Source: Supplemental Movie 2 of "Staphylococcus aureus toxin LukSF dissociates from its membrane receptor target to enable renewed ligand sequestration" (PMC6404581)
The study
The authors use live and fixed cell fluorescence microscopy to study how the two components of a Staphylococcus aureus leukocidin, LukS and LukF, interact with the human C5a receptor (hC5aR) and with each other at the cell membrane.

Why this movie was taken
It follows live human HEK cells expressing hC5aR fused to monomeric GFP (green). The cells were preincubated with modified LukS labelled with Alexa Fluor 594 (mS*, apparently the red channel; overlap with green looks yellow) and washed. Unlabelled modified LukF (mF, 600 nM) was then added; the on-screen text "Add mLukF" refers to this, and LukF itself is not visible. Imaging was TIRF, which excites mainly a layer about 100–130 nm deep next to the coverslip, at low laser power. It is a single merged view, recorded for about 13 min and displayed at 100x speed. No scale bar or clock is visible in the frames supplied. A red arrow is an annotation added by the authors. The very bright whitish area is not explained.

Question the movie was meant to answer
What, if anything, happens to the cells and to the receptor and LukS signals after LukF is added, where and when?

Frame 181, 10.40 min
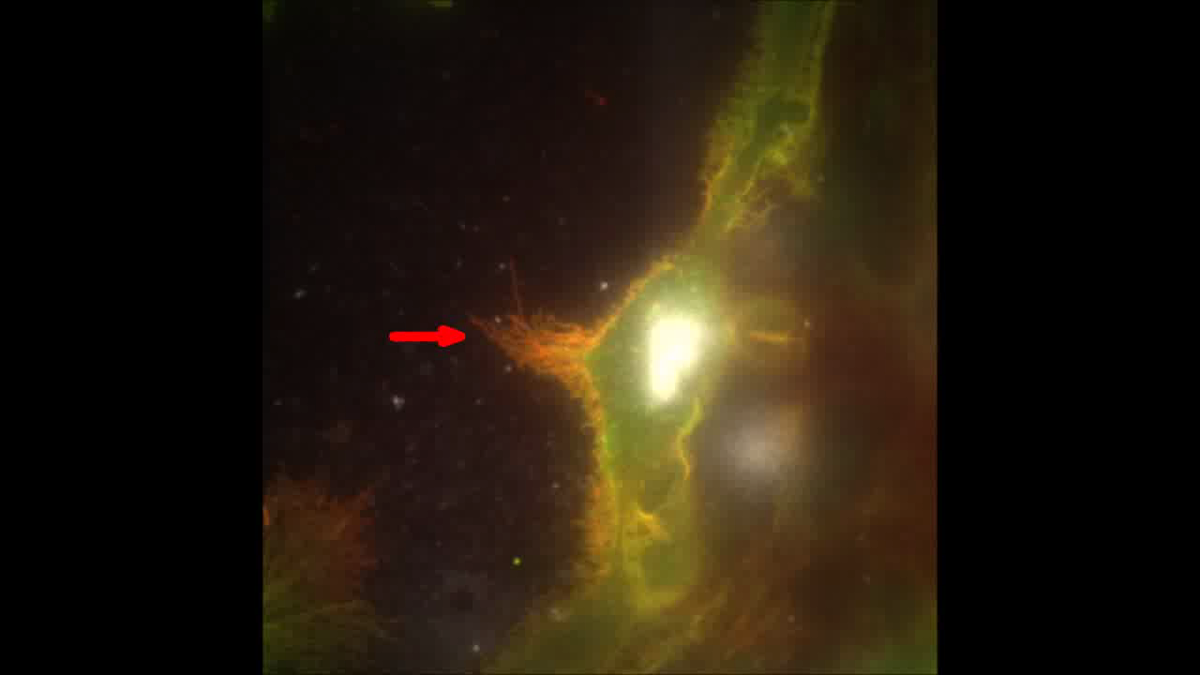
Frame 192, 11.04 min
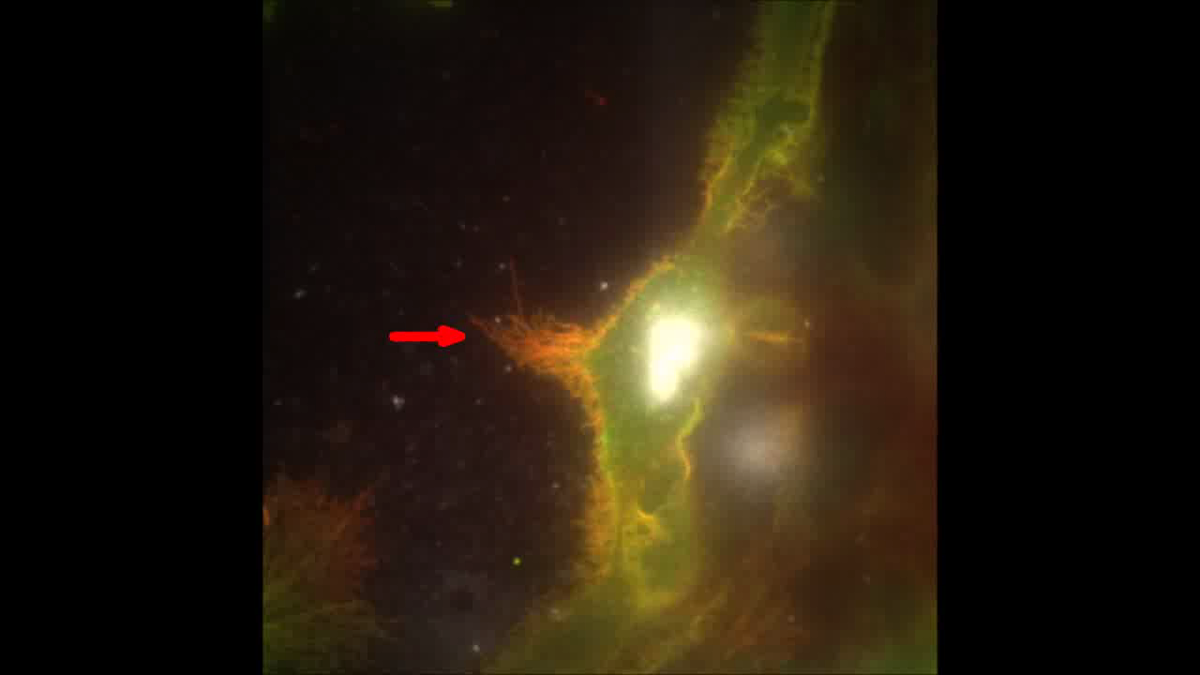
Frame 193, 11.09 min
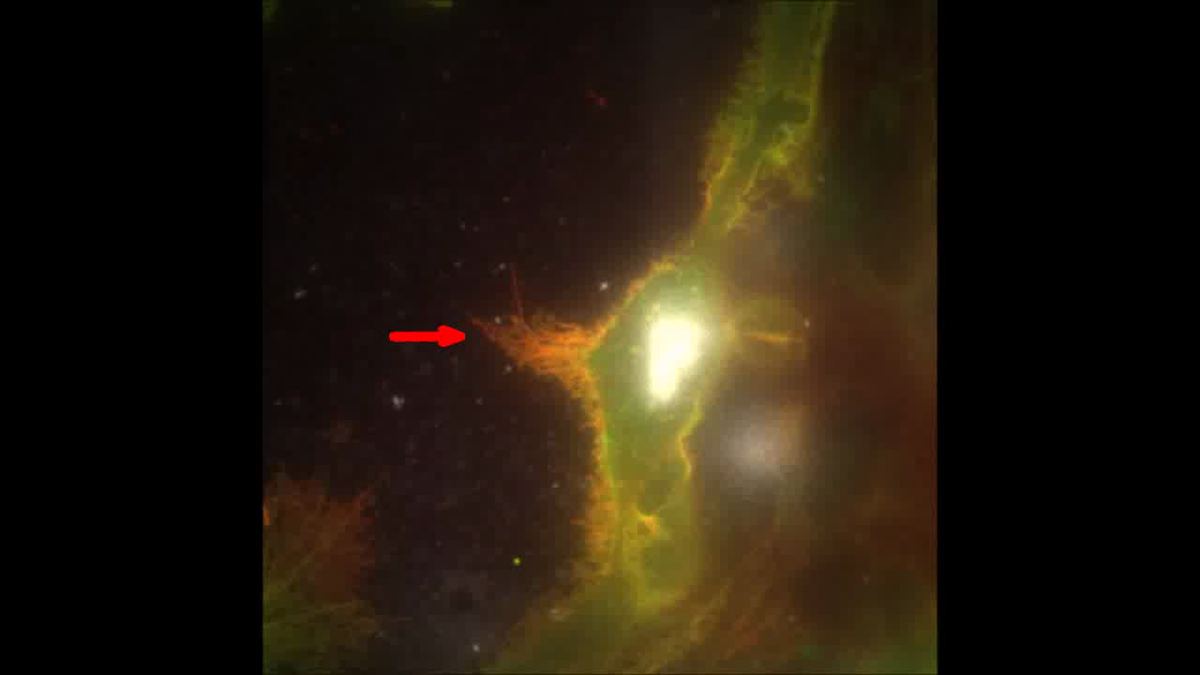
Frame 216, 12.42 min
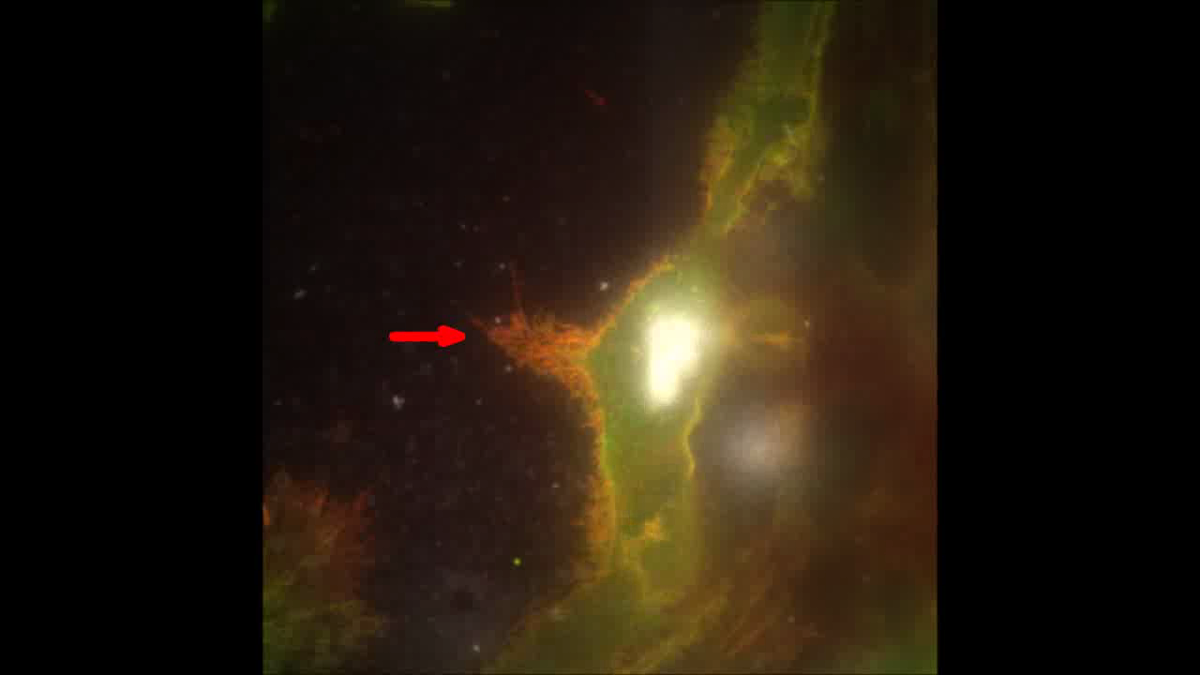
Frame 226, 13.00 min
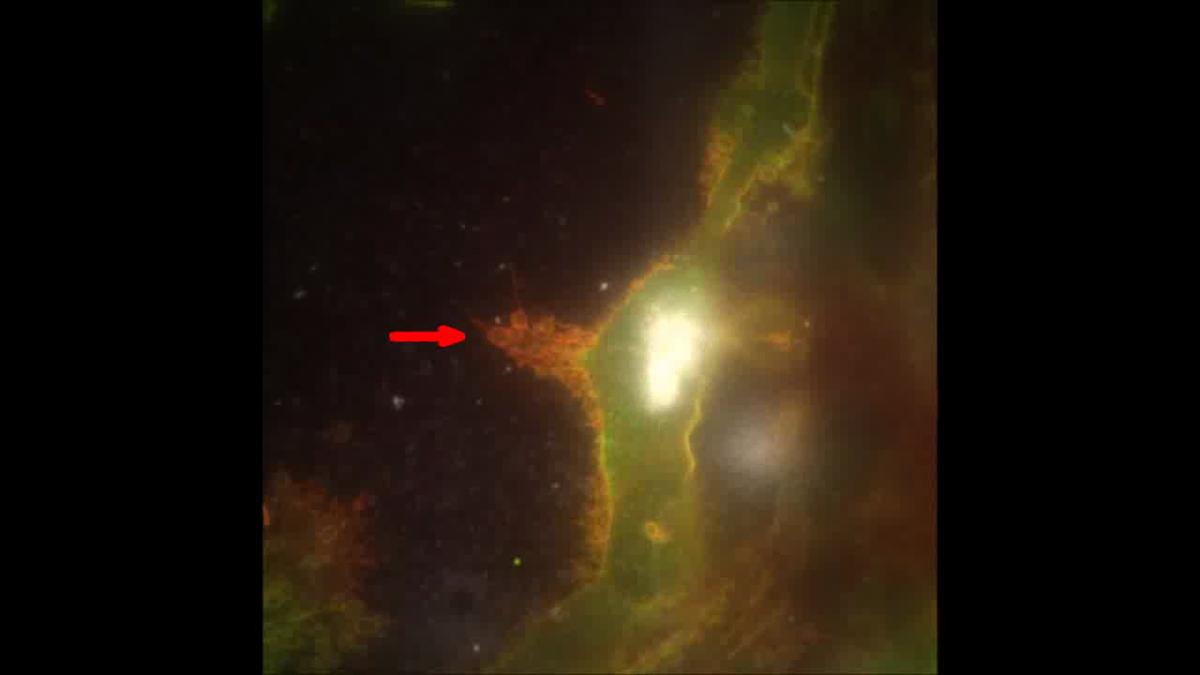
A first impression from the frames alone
A stable branched fold contracts to a bar, then a patch, then a small closed ring. Seen: the fold holds its place for 11 min. From about 11.2 min its arms shorten, it is an isolated patch by about 12.6 min and a ring carrying receptor and LukS by about 12.8 min. This starts before the fan bulges. Inference: a membrane fold may be consumed to supply area to a swelling cell, leaving an isolated contact rim, or it may be closing as a membrane pocket in repair-like uptake. It could be the earliest morphological sign of damage, at a site the arrow does not mark.

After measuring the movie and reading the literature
Membrane fold balls up as toxin-treated cell lyses
In one cell, about 11 minutes after the second toxin part was added, a branched fringe of membrane pulled in to a blob roughly 2–3 micrometres wide with a faint ring, shortly before the marked fan clearly formed vesicles, while neighbouring membrane began changing at about the same time.

Cause cannot be tested here: the data hold no volume, depth, calcium or uptake measurement and no LukS-only recording of equal length. Everything below concerns one fold in one cell.

The branched bright structure low in the main cell really contracts. It keeps its position for about 11 minutes after LukF addition, though it reshapes slowly around frames 113–144 and had changed somewhat since Movie 1. Between keyframes 193 and 217 it pulls in from about 46 x 24 pixels to about 27 x 20, far outside baseline variation. There is no drift over this period, and debris and the right-hand cell stay steady.

The ring is weak. A closed receptor rim is detected in frames 219–226 with small contrast; the LukS channel passes the same test in none of 14 frames. It is best called a patch carrying both signals, with a faint receptor ring.

Movie 1 shows the same cell earlier. In its no-toxin clip this place is a fringed free margin beside a dark gap; after the clip change a lobe lies over the gap and the fringe looks like an underside fold. That it is an overgrown margin is inference. Figure 2A, labelled pre-toxin, already shows the bright fold, so when it formed is uncertain. With LukS alone it did not contract, but that is an earlier time in the same cell and does not exclude later light damage.

The contraction belongs to a wider event. A bright strip beside it disappears, falling by about a third in both colours. By frame 193, four of eight measured regions had changed, including the neighbouring lower-left cell. Round outlines appear by eye in that neighbour by 205 and clearly in the arrowed fan by 217. The reader is right that the fold precedes the fan, by about one to two keyframes, but not that it is uniquely the earliest sign. Movie 3, with both toxin parts, shows fringes withdrawing and fibres turning into rings, without a matching fold.

The best explanation is release and retraction of attached marginal membrane as lysis begins. Swelling or tension is plausible: osmotic swelling makes branched retraction fibres bulge at junctions, and cells losing adhesion retract. Nothing supports repair-like uptake.

The paper describes only vesicle release as lysis; Figure 2 shows the structure before and the patch after, without comment. This is an undescribed detail of a known kind of event. Many cells, depth-resolved imaging and a LukS-only recording with matched light dose would decide whether the order is general.

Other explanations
Rivals overlap and do not sum to 100%.
1. Fold consumed to supply membrane area to a swelling cell (first reader): ~30%. For: several folds change within the same minutes. Against: volume unmeasured; signal stays concentrated in a patch rather than flattening away.
2. Basal membrane lifts out of the TIRF layer, leaving the patch as last contact: ~40%. For: equal loss in both channels next to the patch. Against: moving front and sideways patch shift show retraction too; no depth data.
3. The ring is a small vesicle like those in the fan: ~30%. For: size close to the 1–3 µm vesicles of Figure 2B. Against: closed rim in green only, 0 of 14 frames in red.
4. Repair-like uptake or closing pocket: ~5%. Not tested by anything recorded.
5. Artefact: contraction <3% (zero drift, steady debris, several keyframes, patch present in Figure 2B). Fine ring shape ~20%: compressed video and a hole near the resolution limit.
6. Late light damage or spontaneous remodelling: ~20%. For: the cell had already been imaged through Movie 1, and slow reshaping occurred earlier. Against: stable through Movie 1. No matched-length control.

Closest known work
Nearest opened: PMC11900186 (passages). Hypotonic swelling makes micron-scale bulges on retraction fibres over tens of seconds, preferentially at branch sites; attributed to membrane tension. Same: branched adherent membrane rounding up at micron scale. Differs: no pore-forming toxin, thin trailing tubules, no arm retraction to an isolated patch under a cell, bulges vanish in 3–5 min.
PMC10165398 (opened, passages): loss of adhesion makes HeLa cells round up, leaving retraction fibres. Same: attached margin retracts. Differs: enzyme trigger, no lysis, no ring.
PMC6404581 (source, opened): same cell; reports vesicle release, displays the fold's endpoint without describing it.
PMC9950420 and PMC6525174: search listings only, not opened (retraction-fibre swellings; vesicles from lytic monocytes).
Left as new: only that one attached fold in one leukocidin-treated cell retracted to a patch about a minute before vesicles were clear at the arrowed fan. Nine title-and-abstract searches — eight in fact made — found no earlier description; full texts were not searched.

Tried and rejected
Codec jumps: differences peak every 12 frames, so onset was retested on keyframes; timing is limited to 0.69 min. Drift, focus and bleaching as the cause: rejected. 'Earliest sign': rejected as unique, since 4 of 8 regions changed by frame 193, three with larger z than the fold. 'Ring with LukS': 0 of 14 frames pass in red. 'Stable for 11 min': only in position; it reshaped around frames 113–144 and between movies. Toxin-to-receptor ratio: excess red/green rises 1.40 to 1.79 in the patch, but GFP falls throughout and background changes, so not interpreted. Lower-left cell brightens to 1.06 while the main cell dims; unexplained. Not possible with these data: volume, depth, calcium, uptake, and a matched-length LukS-only control. Movies 4, 5, 7 gave no usable comparison.

